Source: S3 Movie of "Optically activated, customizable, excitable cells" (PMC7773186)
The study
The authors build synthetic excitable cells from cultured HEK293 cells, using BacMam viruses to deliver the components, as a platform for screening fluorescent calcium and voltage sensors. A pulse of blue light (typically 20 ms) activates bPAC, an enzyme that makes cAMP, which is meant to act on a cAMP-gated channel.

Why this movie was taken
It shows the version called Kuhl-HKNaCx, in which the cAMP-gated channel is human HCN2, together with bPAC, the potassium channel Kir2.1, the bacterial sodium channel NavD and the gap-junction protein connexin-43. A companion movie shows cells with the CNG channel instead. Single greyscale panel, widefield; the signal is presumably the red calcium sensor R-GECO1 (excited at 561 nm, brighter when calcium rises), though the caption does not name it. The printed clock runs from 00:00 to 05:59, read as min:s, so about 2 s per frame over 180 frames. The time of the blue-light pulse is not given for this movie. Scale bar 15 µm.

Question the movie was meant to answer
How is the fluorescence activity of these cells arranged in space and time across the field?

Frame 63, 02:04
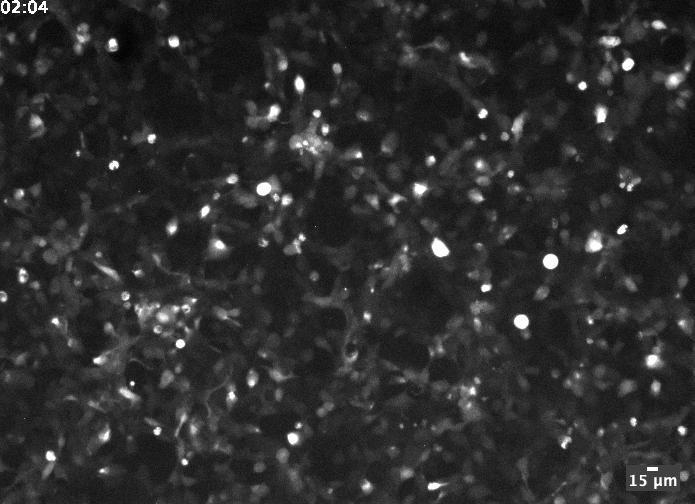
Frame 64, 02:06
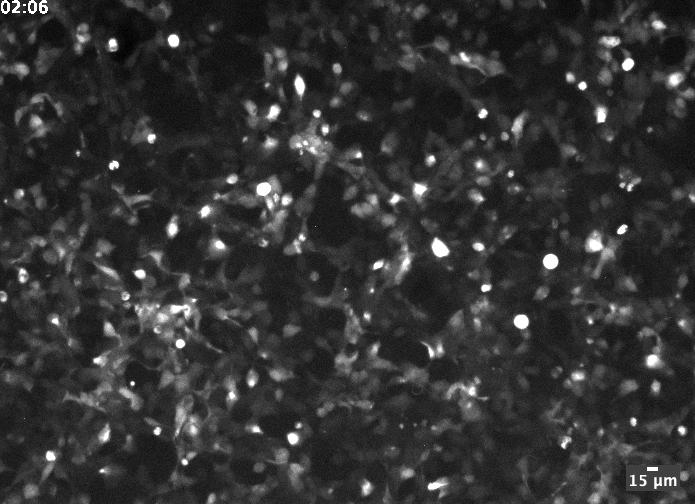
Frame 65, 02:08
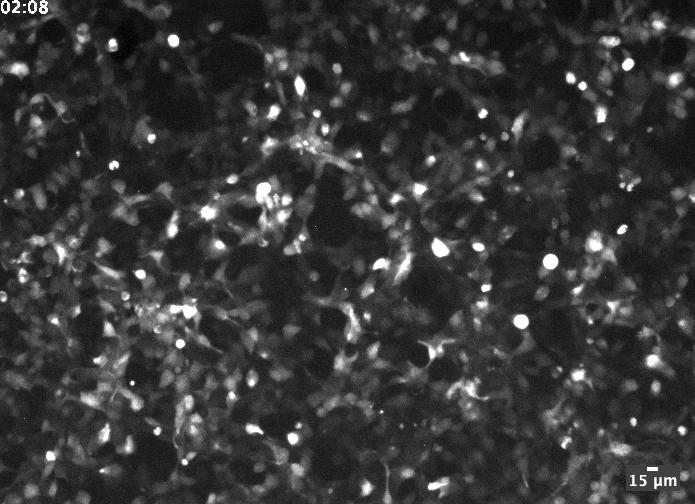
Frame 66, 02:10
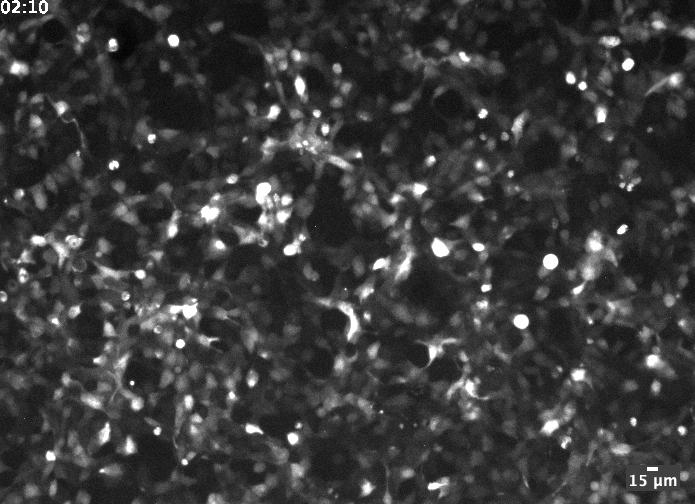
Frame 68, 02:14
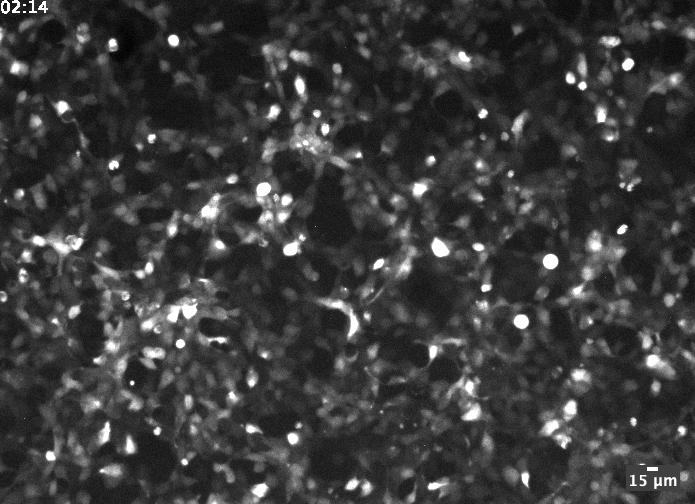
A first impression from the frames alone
The light response is a field-wide scatter of delayed onsets rather than a resolved travelling wave. Seen in frames: responders appear in widely separated places by 02:04-02:06, and new ones continue among lit and dim cells for 10 s or more. The notes found little similarity in onset between neighbours beyond about 25 µm and a top-to-bottom lag under 2 s. The authors describe a spreading, wave-like pattern. Inference: growth of the lit area can come from a distribution of cell delays after one shared trigger, without conduction through connexin-43. The small top-to-bottom lag could reflect uneven light or expression.

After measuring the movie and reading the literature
Light-triggered cells respond in scattered order, no slow wave
After one flash of blue light, about 500 spots in one movie of engineered cells switched on their calcium signal mostly 4 to 17 seconds later, in an order that position barely predicts, so no slow travelling wave is visible; whether cell-to-cell coupling plays a part is untested.

The test that would settle the mechanism, HCN2 cells without connexin-43 or with only part of the dish lit, is not in the movies. What can be tested is whether the response travels slowly. In the one HCN2 movie it does not visibly do so.

These HEK cells carry a light-driven cAMP maker, HCN2, Kir2.1, a sodium channel and connexin-43. The authors say activity seems to spread like a wave. The first reader saw scattered delays. The pulse shows itself as a one-frame brightening at frames 61 and 121. After the first, 497 sites rise, mostly 4-17 s later, a spread far larger than timing error.

Position predicts almost none of this. Neighbours beyond about 15 um are no more alike than chance and a cell's neighbours do not predict its onset. Against complete randomness, there is a slight tilt explaining 1.6% of variance, and very close pairs are similar, though only 15 pairs exist. Inserted plane waves of 10-100 um/s are found in every run, and local waves from few sources up to 50 um/s. Many tiny sources spreading faster would be missed. One real event, a CNG rosette at about 7 um/s that began before the second pulse, is caught; five other local events showed no such order.

The CNG movie S2 agrees overall, with some similarity at 25-35 um that fades when late onsets are dropped. S4 has too few cells to decide. The onset maps therefore give no support to the wave-versus-rosette contrast for the pulse response itself.

Calcium at 2 s per frame cannot show voltage. Excitable HEK tissue can conduct at centimetres per second, so a fast front followed by variable calcium delays would look the same.

On connexin-43 the paper's own plots disagree. Cells without it still show the burst in S6C, and without CNG as well in S7C. But S4C, without connexin, has no clear burst, while S5C, with it, does in at least one row, and cells lacking both HCN2 and connexin respond little and not to the first pulse. Endogenous connexin remains. So 'no conduction through connexin-43' is an untested possibility.

S8C already plots the scatter in time; its lack of order in space is not in anything I viewed. The nearest known result is PMC5199124, where calcium responses to ATP vary without spatial correlation. This is a sound correction to a visual description, and a new case of a known kind.

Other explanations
1) Slow calcium wave: plane or few sources, about 3%, as the tests find inserted ones. Many small sources (15 or more at 100 um/s, 30 at 50 um/s or more): not excluded, about 10%, power 1/20 to 7/20.
2) Fast electrical wave then variable calcium delays: not excluded, about 20%. Test needed: fast voltage imaging. Kir2.1/Nav1.5 HEK tissue conducts on a cm/s scale (simulated up to 27.1 cm/s with barium, PMC5291544), crossing ~0.95 mm within one frame. Not required, since Methods describe LED illumination through the microscope and the flash is seen field-wide.
3) Uneven light setting the order: about 5%; flash brightness, an imperfect proxy, has rho=0.10, p=0.035 with t50. It or expression could give the 1.6% tilt; untested.
4) Artefact: about 3%; flash lasts one frame, saturated sites 6%, sham times give few sites. Blur would create spatial correlation. Some late onsets may be spontaneous, which would dilute spatial order; limiting to t50 under 16 s gave the same result.

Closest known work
PMC5199124 (opened) is nearest: calcium responses to ATP vary widely, including latency to half maximum, and cells with similar trajectory features 'were not spatially correlated'. Same: one stimulus, private delays, no spatial order. What is left as new: the same in one light-triggered HCN2 sheet with added connexin-43 that its authors call wave-like, with wave speeds bounded by controls.
PMC7773186 (source, opened): same data, opposite visual description.
PMC5291544 (opened): excitable HEK monolayer, electrical conduction at cm/s scale; no calcium.
PMC12485884 (abstract only): HEK293T calcium after hypotonic shock reported to pass to neighbours through connexin-43; contrasting.
PMC5640625 (abstract only): astrocyte calcium waves by gap junction and ATP; resembles the CNG rosette only.

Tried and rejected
Radial spread from a best-fit centre (p=0.08 all sites; p=0.025 early sites, r only 0.135); local density of responders (rho about 0); amplitude, resting brightness or flash brightness as main cause of delay (all weak); nearest-neighbour prediction (none). The 20% onset measure failed (NaN) and was dropped. First S4 analysis used the wrong pixel scale and gave a false short-range signal; redone in a check. Five of six bright local events gave no distance-time order. The claim that connexin is dispensable was cut from 65% to 45% after viewing S4, S5 and S11.

